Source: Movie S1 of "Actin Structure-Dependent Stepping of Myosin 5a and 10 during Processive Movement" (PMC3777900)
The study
The authors use purified proteins, with no cells in view, and TIRF microscopy to compare how two-headed fragments of myosin 10 and myosin 5a behave on single actin filaments and on flat actin rafts cross-linked by fascin or α-actinin.

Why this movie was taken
It is the single-filament assay for myosin 10. The protein is a bovine myosin 10 fragment (amino acids 1-940) made in Sf9 insect cells and forced to dimerise by a GCN4 leucine zipper (m10-HMM-Zip). Its calmodulin was exchanged for Alexa Fluor 488-calmodulin, so labelled myosin appears green. Rabbit skeletal actin filaments, labelled with rhodamine phalloidin (shown red in the paper's figure), are fixed to the coverslip by biotin-avidin; no red filament is evident in the first and last frames of this file. One panel, 2 frames per second, played 2.5 times faster than real time, 23 °C. ATP concentration for this movie, scale and clock are not given.

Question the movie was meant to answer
What do individual labelled myosin 10 molecules do over time in the presence of single actin filaments?

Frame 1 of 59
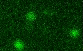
Three labelled myosin 10 spots are held still enough near the coverslip to be imaged, and a single frame cannot show whether they are walking, paused or stuck. Myosin 10 is an actin motor best known in cells for travelling to filopodial tips. Each heavy chain here has an ATP-hydrolysing head, a lever carrying three calmodulin-binding IQ motifs, and a stretch of single α-helix beyond it; the leucine zipper forces two chains together. In processive myosins, ATP binding releases one head from actin while the partner holds on, and the lever swing biases the free head forward, for myosin 10 toward the barbed end. Processivity requires that both heads rarely let go together, so the assay asks whether this dimer moves along one filament, and how far, or merely binds and detaches.

Each spot is an optical blur far larger than the molecule. One is dimmer than the other two, probably because fewer of its up to six calmodulins were exchanged for Alexa Fluor 488-calmodulin, though bleaching or clustering could also make spots differ. Faint haze between them may be freely diffusing myosin or calmodulin. No filament is evident, so attachment to actin is assumed, and nonspecific binding to glass remains possible.

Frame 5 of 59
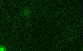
Myosin 10 molecules are binding and letting go within a second or so, rather than staying attached for long walks. Over these 2 s all three original spots vanish: one after a single frame, one after two, and the third stays in place for three frames, dimming in the last. Three new arrivals land elsewhere, after gaps or at distances that argue against the originals having walked there. The dimmest holds one site for two frames and is gone. Another is already fading at its second frame, as expected if it left partway through the exposure, though bleaching of some dyes could look similar.

The last newcomer stays for three frames and shifts in small, same-direction increments of about a quarter to a third of a spot width, running along the field edge into its corner. That could be a short processive run, but the corner cuts off its image. Brief dwells probably mean that both heads often release actin close together in the ATPase cycle. This turnover weakens the permanently stuck reading, but brief binding to glass remains possible.

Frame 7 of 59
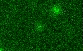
Myosin 10 keeps turning over at the surface, with one molecule leaving, two arriving, and one outlasting the rest. The fading newcomer is gone by the next frame. A different molecule then appears faintly and is stronger half a second later, about 0.4 of a spot width away. The gain in signal fits binding partway through the first exposure; the shift might be a short advance, but two positions cannot confirm a direction. Another lands in the current frame, well away from every earlier spot.

The molecule at the field edge is still bright after 2.5 s and only a remnant remains at 3 s, so it stayed about 2 s, longer than the other contacts. Its remaining signal lies in the corner it was heading for, which modestly favours a slow processive run out of view, though detachment or bleaching could also dim it.

The rising haze is probably display rescaling as that bright spot leaves, not more free myosin.

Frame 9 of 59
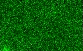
Myosin 10 again lets go within about a second of binding. Both molecules that were attached mid-field are gone by the next frame, after no more than two frames each, and the remnant at the field edge has faded to at most a trace. Each leaves without an intermediate position, which fits release into solution better than walking away, though single-step bleaching cannot be excluded.

One molecule then lands near that same edge, on the very site used by one of the first three molecules 3.5 s before. Half a second later it is empty, and a partly clipped spot sits nearly two spot widths away, where the edge-drifting molecule had landed 3 s before. Reuse of two sites within a fraction of a spot width suggests that something fixed is capturing dimers there, probably one unseen actin filament, although sticky patches of glass could do so too. One dimer moving fast between the sites cannot be excluded, but the earlier drift was far slower, and release plus new binding at a repeated site fits better.

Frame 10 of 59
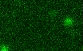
A myosin 10 molecule has newly bound in open field, while the one near the edge holds on for a second frame. The newcomer is already bright, with nothing clear at its site half a second earlier and no trail leading to it, so it probably came from solution and caught an actin filament, although brief sticking to glass would look the same.

The edge molecule shifts about a quarter of a spot width, along the edge and toward the corner. That is the same direction, from the same starting place and at close to the same pace as the molecule that drifted there 3 s earlier. A dimer stepping along a filament with fixed polarity would repeat such a path, whereas molecules stuck to glass would not be expected to. It also weakens the fast-walker reading of the preceding jump, because a dimer that had covered nearly two spot widths in half a second would not be expected to slow so much. Two positions of a partly clipped image still make this only a candidate run.

A very faint patch near the newcomer may be a sparsely labelled or briefly bound myosin, but is too weak to call. The darker background is probably display rescaling, not less free myosin.

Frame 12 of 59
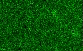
Myosin 10 has almost cleared from the surface by the end of this second, so release briefly outpaces new binding. The edge molecule advances again, reaches the corner in its third frame and vanishes. Its whole shift, about 0.7 of a spot width in 1 s, retraces the path of the first edge molecule in the same direction, at a similar or slightly faster pace. Two dimers taking one path the same way fits stepping along one filament, which heads can follow only according to its polarity; clipping still hides how each run ended.

The bright mid-field molecule persists at nearly the same site for a second frame, dimmer, and is then gone. It dwelt about 1 s with no more than about a quarter of a spot width of shift, so it probably let go, though bleaching is possible.

A third molecule appears beside the mid-field one for a single frame. It could be the earlier faint patch moved along, but a weak signal remains near that patch's site, so a new landing fits better. These sites, with a faint patch beyond them, form a rough diagonal, perhaps marking one unseen filament offering successive binding sites. The brighter haze again probably reflects rescaling once the bright spots are gone.

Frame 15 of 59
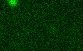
Myosin 10 binding stays in a lull for about another second before one strongly labelled molecule lands at the field edge, far from the sites used just before. Nothing clear marks that site half a second earlier, so it probably came from solution, although the clipped view cannot exclude its stepping in from beyond. At low motor concentration, arrivals should be random and such gaps expected: free myosin and accessible actin set the waiting time, whereas head release sets the dwell.

During the lull, a weak patch stays at nearly the same mid-field site for two frames and is barely distinguishable in the third. It may be a sparsely labelled dimer held without visible stepping, or dye left on the glass. A second weak patch, nearer the side, persists only doubtfully. Neither shows directed travel. Neither stands out once the bright molecule lands, but rescaling also darkens the background then, so their release cannot be timed.

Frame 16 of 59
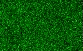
Myosin 10 has let go again, leaving no clearly attached molecule in the field. The strongly labelled molecule at the edge is gone after a single frame, so it was in view for less than about 1 s. Having been bright, it most likely released whole into solution; with up to six dyes, bleaching all of them that quickly seems less likely. Because its image was already clipped, a fast step or two out of view cannot be excluded.

The empty field makes the display rescale to noise, which should favour weak spots, yet no distinct patch remains at the earlier weak mid-field site. That argues against dye left permanently on the glass there and fits a sparsely labelled myosin that has since released or bleached. An empty surface is what brief dwells and sparse random arrivals predict: no dimer is held here for long, whether by actin or by glass.

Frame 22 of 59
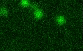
Myosin 10 binding resumes after about another second of near-empty surface, and four molecules are now attached at once. Random arrivals can cluster like this without any change in motor activity. A molecule clipped at the field edge lasts one frame. Another, low in the field, holds for two frames, shifts only a fraction of a spot width and is gone. A third appears faintly, strengthens nearby as if it bound partway through an exposure, and has now vanished; a new spot lies more than a spot width away, so either a fast run or release plus new binding is possible.

A faint streak now joins two bright molecules. Myosin moving or repeatedly touching down along one unseen filament during the exposure could leave it, as could weak filament bleed-through. A dim molecule sat beside this line half a second earlier, so the brighter spot just beyond may be that dimer displaced, or a new arrival. The alignment strengthens the case for actin binding, but does not establish walking.

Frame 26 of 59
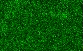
Myosin 10 mostly turns over again, but the molecule at the field edge gives another candidate for a processive run. It stays attached for four consecutive frames, at least 1.5 s, and shifts the same way each time, totalling over half a spot width before only a trace, if anything, remains. Its path roughly extends the line of the earlier streak, as expected if one head holds an unseen filament while the other steps. Clipping makes the size of this shift uncertain, and its end could be exit, release or bleaching. Like the earlier corner runs, it moves out of view before it can be followed far.

The other three bright molecules leave within half a second. The streak goes with them, weakening my bleed-through reading, since a fixed filament should persist, and favouring brief myosin contacts or movement.

Two dim molecules, one near a vacated site, last two frames with shifts too small to give a direction. By the end only a weak patch, probably a sparsely labelled dimer, remains on the side nearer the edge; the brighter haze is display rescaling. Slow runs may therefore be a minority among brief encounters.

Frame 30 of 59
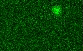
Myosin 10 passes through another sparse spell of about 1.5 s before a strongly labelled molecule binds. The weak patch on the side nearer the edge is still at nearly the same site half a second later, so a sparsely labelled dimer was probably attached there without visible stepping. A second weak signal appears at the edge for that one frame, and both are then gone, by release or bleaching.

For the next two frames no molecule stands out. The bright newcomer then lands a little more than a spot width from the vacated patch. That gap and its much stronger signal argue against the weak dimer having walked there, and favour a different molecule arriving from solution. It lands within about a tenth of a spot width of a site occupied briefly near 3 s, more than 11 s earlier. Such reuse fits a fixed, unseen filament catching successive dimers, though a sticky spot on the glass could also do it. Its compact, bright image suggests it was held through much of the exposure, but one frame cannot distinguish stepping, pausing on actin or sticking to glass.

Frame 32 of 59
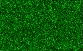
Myosin 10 makes another brief contact: the strongly labelled molecule fades to a weak, diffuse patch within half a second and is gone by the next frame. Since it was absent just before its bright frame, its whole visible dwell was probably no more than about a second. The dim stage is what release early in an exposure would leave, both heads having let go of actin before much light was collected. Bleaching of most of its dyes, or a second, sparsely labelled myosin nearby, could look similar.

The weak patch is centred roughly a third of a spot width from the bright position. That might be a short advance along an unseen filament before release, but so faint a signal is too noisy to place well, and no third position exists to confirm a direction. This encounter therefore adds to the short dwells rather than to the candidate runs, and argues against lasting adhesion to glass here.

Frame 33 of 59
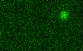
A myosin 10 molecule has bound from solution, ending a gap in which no molecule stood out. Its site is empty half a second earlier, when the display was stretched enough to bring out even a dim molecule, and no trail leads to it. Arrival from solution therefore fits much better than walking in from elsewhere in the field.

Its strong signal suggests several labelled calmodulins held near the surface for much of the exposure. A freely diffusing dimer would smear into haze, so something is holding this one. In myosins generally, a head carrying ADP and phosphate first touches actin weakly, then grips strongly as phosphate leaves, and that is probably what captured it here. It sits where the weak dimer was held about 3 s earlier, another reused site, which fits a fixed actin track beneath; brief sticking at a favoured patch of glass would look the same. The round, unstretched image shows no sign of fast travel within the exposure. Slow stepping needs later frames to test.

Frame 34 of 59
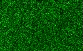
This myosin 10 molecule has already let go, so its encounter lasted less than about 1 s and offers no later position to test for stepping. Its site is back to background with no dim remnant, even though the display is now stretched to noise, and no displaced spot stands out anywhere else.

Unlike the contacts clipped at the edge, this one sat nearly two spot widths inside the field. Walking out of view would have meant crossing that distance in half a second without pausing, so release into solution is much more likely. Complete bleaching of several dyes that quickly is possible but less likely.

One guess is that only one head ever held actin: if it binds ATP and detaches before its partner finds a site, the dimer is lost without a run. A brief touch on glass could look the same, but lasting adhesion is ruled out for this molecule unless it bleached.

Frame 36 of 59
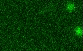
Myosin 10 binding resumes in a burst after the empty frame, and all three first arrivals lie roughly along one line, two strong and one faint. Separate landings on glass should scatter, so this modestly supports one unseen actin filament offering several binding sites, though three points can line up by chance.

Half a second later the two strong molecules have let go: one site is empty, and the other keeps only a faint patch, as if its dimer released early in the exposure. The faint third is now bright at nearly the same site, which fits binding partway through the first exposure.

One dimer running along the line and pausing at each site could produce a similar sequence. The dark gaps between spots and the patch left behind make separate binding events more likely. A fourth molecule, slightly clipped, has landed at the field edge well off that line, probably from solution.

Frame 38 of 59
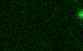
Myosin 10 keeps turning over, and the molecule that landed at the field edge may step briefly before it leaves. Half a second after landing it is still strong but sits nearly half a spot width further into the field. Clipping cannot create this inward shift, and probably hides some of it. Slow stepping along an unseen filament fits, as does release of one dimer and binding of another close by. Its heading is broadly the same as that of the edge-directed candidate at 10.5–12 s; it moves inward only because it started from a different edge. Two short paths cannot show whether the filaments beneath them share an orientation.

By the next frame that molecule is gone, so it stayed about 1 s. A trace further inward is too weak to count as a third position. The bright molecule nearer the top had already released, or bleached, half a second earlier.

A new molecule, partly clipped, is now bound about two spot widths from the vacated site. That distance and change of direction favour separate binding over one dimer running there.

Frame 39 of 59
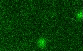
One myosin 10 dimer holds on at the field edge for a second frame while another binds mid-field. The edge molecule is now only about a third as strong relative to the camera noise, more than display rescaling would cause. Such a loss fits release partway through the exposure or bleaching of some of its dyes.

Its centre lies perhaps a fifth of a spot width further into the field. Stepping inward along an unseen filament would do this, but should also uncover more of its clipped image rather than weaken it, and the shift is too small to establish travel. It therefore counts as a dwell of about half a second or more, not a run.

The newcomer sits more than six spot widths away, with no convincing signal there half a second earlier, so it probably arrived from solution. Its modest signal could mean that it bound partway through the exposure or carries few labelled calmodulins; if it stays, the next frame should help separate these.

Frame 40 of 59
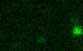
Myosin 10 exchanges again: both attached molecules leave or nearly leave within half a second, and a strongly labelled one binds near the field edge. It binds on the short path taken by the inward-shifting molecule about 1.5 s before, within a quarter of a spot width of where that one landed. This site has therefore caught two dimers in 2 s, as a fixed filament there would.

The mid-field newcomer is now only a faint patch, so it did not settle into a longer dwell. Release early in this exposure fits, its whole stay being under about 1 s, although bleaching is possible. The patch lies about 0.4 of a spot width from the first position, too faint to count as a step.

The bright molecule sits about two spot widths from the vacated edge site, with a weak trace between them that might suggest travel. However, one dimer covering that distance within a frame would, if spots are diffraction-limited, exceed about 1 µm/s, against roughly 300 nm/s for myosin 10 on single filaments (PMC5025751). Its stronger signal also favours a new arrival from solution, and the trace may be another brief contact.

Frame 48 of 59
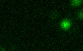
One myosin 10 dimer now makes the clearest processive run so far. The bright molecule stays attached for about 4 s and travels inward from the field edge along a nearly straight path, covering about two spot widths. Its first stretch follows the line of the molecule that shifted inward at 17.5–18 s, in the same direction. Its advance is uneven: it barely moves midway and again in the last half second, perhaps while a head waits for ATP or product release, though such short stalls could partly be localisation noise. This consistent direction argues against glass adhesion or random sliding, and fits heads taking turns along one unseen filament, probably toward its barbed end. Individual steps are not resolved. It is also the brightest molecule so far, so it may carry unusually many labelled calmodulins, and two dimers travelling together cannot be excluded.

A dimmer molecule lands beside it, lasts two frames and leaves without following, so brief contacts continue, including a few others further off. Two clipped molecules have just bound near the edge, one of them at a site used about 5 s earlier. The runner's slow pace also supports its having arrived by new binding rather than crossing two spot widths in half a second.

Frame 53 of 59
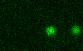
The same myosin 10 dimer keeps walking, and its restart shows that it had paused rather than stuck to glass or reached a filament end. It sets off on a new heading, turned by about 50–55° from its first leg, so the last stall came at a corner. It then advances every half second by roughly 0.4–0.5 of a spot width along a nearly straight line, covering more than two spot widths in 2.5 s at about twice its earlier average pace. A sharply bent filament could cause this, but the dimer may have changed tracks at a crossing: several earlier brief landings lie roughly on the straight continuation of the first leg. In other work, cargo carried by myosin 5a teams can turn at actin intersections (PMC5461480). The whole run now exceeds 6 s with no lasting loss of signal, as expected if the rear head binds ATP and releases while its partner holds.

Other dimers still make short contacts. One clipped at the edge drifts outward and is gone within about 1.5 s; the other leaves its site after one frame, with a weaker spot nearly a spot width away. A strong newcomer has just bound about three and a half spot widths behind the runner, on the track the runner covered 6 s before.

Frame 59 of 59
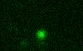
The long-lived myosin 10 dimer is still walking when the movie ends, so its run of more than 9 s is a lower limit. It advances every half second, covering nearly one and a half spot widths in 3 s. Its steps shrink over the first 2 s, then lengthen, a change of pace that could reflect variable waits for ATP binding or product release. Its heading changes by only about 10° as it speeds up, a slight bend beside the sharp turn it made earlier, as expected if the motor follows a gently curved filament.

The strong newcomer retraces the runner's first leg: over three frames it moves about two thirds of a spot width in the same direction, staying within a small fraction of a spot width of that path and going nearly as fast as the runner did there. It vanishes within about 1.5 s, before the corner, by release or bleaching. Two dimers following one line the same way, after the shorter inward shift at 17.5–18 s, is strong evidence for a fixed polar track, as an actin filament would be. Since the runner outlasts its follower, run length varies greatly on the same track.

A dimmer molecule stays about 1 s, and faint patches appear late. Most encounters here are brief, but myosin 10 dimers can clearly move processively.

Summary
Labelled myosin 10 dimers arrive from solution, are held near the coverslip, presumably by actin, and usually leave within 0.5–1.5 s. During 0–19 s this turnover dominates, with near-empty spells around 5.5–7, 7.5–10 and 12.5–14 s and bursts of several molecules near 10.5 and 17.5 s, as random binding would give. Landing sites are reused: about twice as many landings as chance predicts fall within about a third of a spot width of another. A few molecules shift slowly in one direction before vanishing. Two take the same path into a corner of the field at 1–3 and 4–5 s, and another leaves by an edge at 10.5–12 s.

At 19.5 s one bright dimer binds near the field edge and stays until the movie ends at 29 s. It moves inward unevenly, about two spot widths (full width at half maximum) in 4 s, pauses, turns by about 50–55°, covers over two more in 2.5 s, then nearly one and a half in 3 s. At 26–27 s a second strong dimer follows the start of the same path in the same direction before vanishing.

The likely mechanism is alternating heads: ATP releases the rear head while its partner grips actin. ATP turnover, individual steps and filaments are not seen.

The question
Partly answered. Individual myosin 10 molecules mostly bind briefly and leave, but some move processively. The clear evidence is frames 40–59: one molecule persists for at least 9.5 s and travels nearly six spot widths, pausing and restarting. Frames 53–55 show a second, short run on its track, and frames 3–6, 9–11, 22–25 and 36–37 contain shorter candidates. Brief contacts appear throughout, for example frames 30–32 and 33–34.

The movie cannot show that the track is a single filament, which way its barbed end points, or a calibrated speed. If spots are diffraction-limited, the long run averages very roughly 150–200 nm/s, somewhat below the 200–300 nm/s reported for other zippered dimers on single filaments (PMC5025751). One long run, possibly chosen for display, cannot give run length or the processive fraction.

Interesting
1. Dwell times differ greatly, even on one track: many last under about 1 s, one over 9 s. Most encounters may fail before the second head binds, or some dimers may be damaged. The runner is also the brightest molecule, so it may be two dimers travelling together. The difference is clear, the cause is not. The runner stays bright, so bleaching is unlikely to explain most bright losses. Test: fit dwell distributions across ATP concentrations, with an actin-free control for glass binding, and count dyes by bleaching steps.

2. The runner stalls and turns sharply at about 23–23.5 s, then goes about twice as fast. It may have switched filaments at a crossing, since earlier brief landings lie roughly straight ahead of its first leg, or followed a kinked filament; slow ATP binding or product release could also cause stalls. I am confident of the turn, less of its cause. Test: record actin and myosin together, with faster, nanometre tracking while varying ATP and ADP.

3. Molecules repeat one another's paths: three share the runner's first leg, all moving the same way, and two share the path into the corner. Glass adhesion would not give this, but a filament of fixed polarity would. I am confident of the shared path for the runner and the 26–27 s dimer, and fairly confident of the others, which are short or clipped. Test: use polarity-marked filaments to ask whether every run heads to the barbed end.

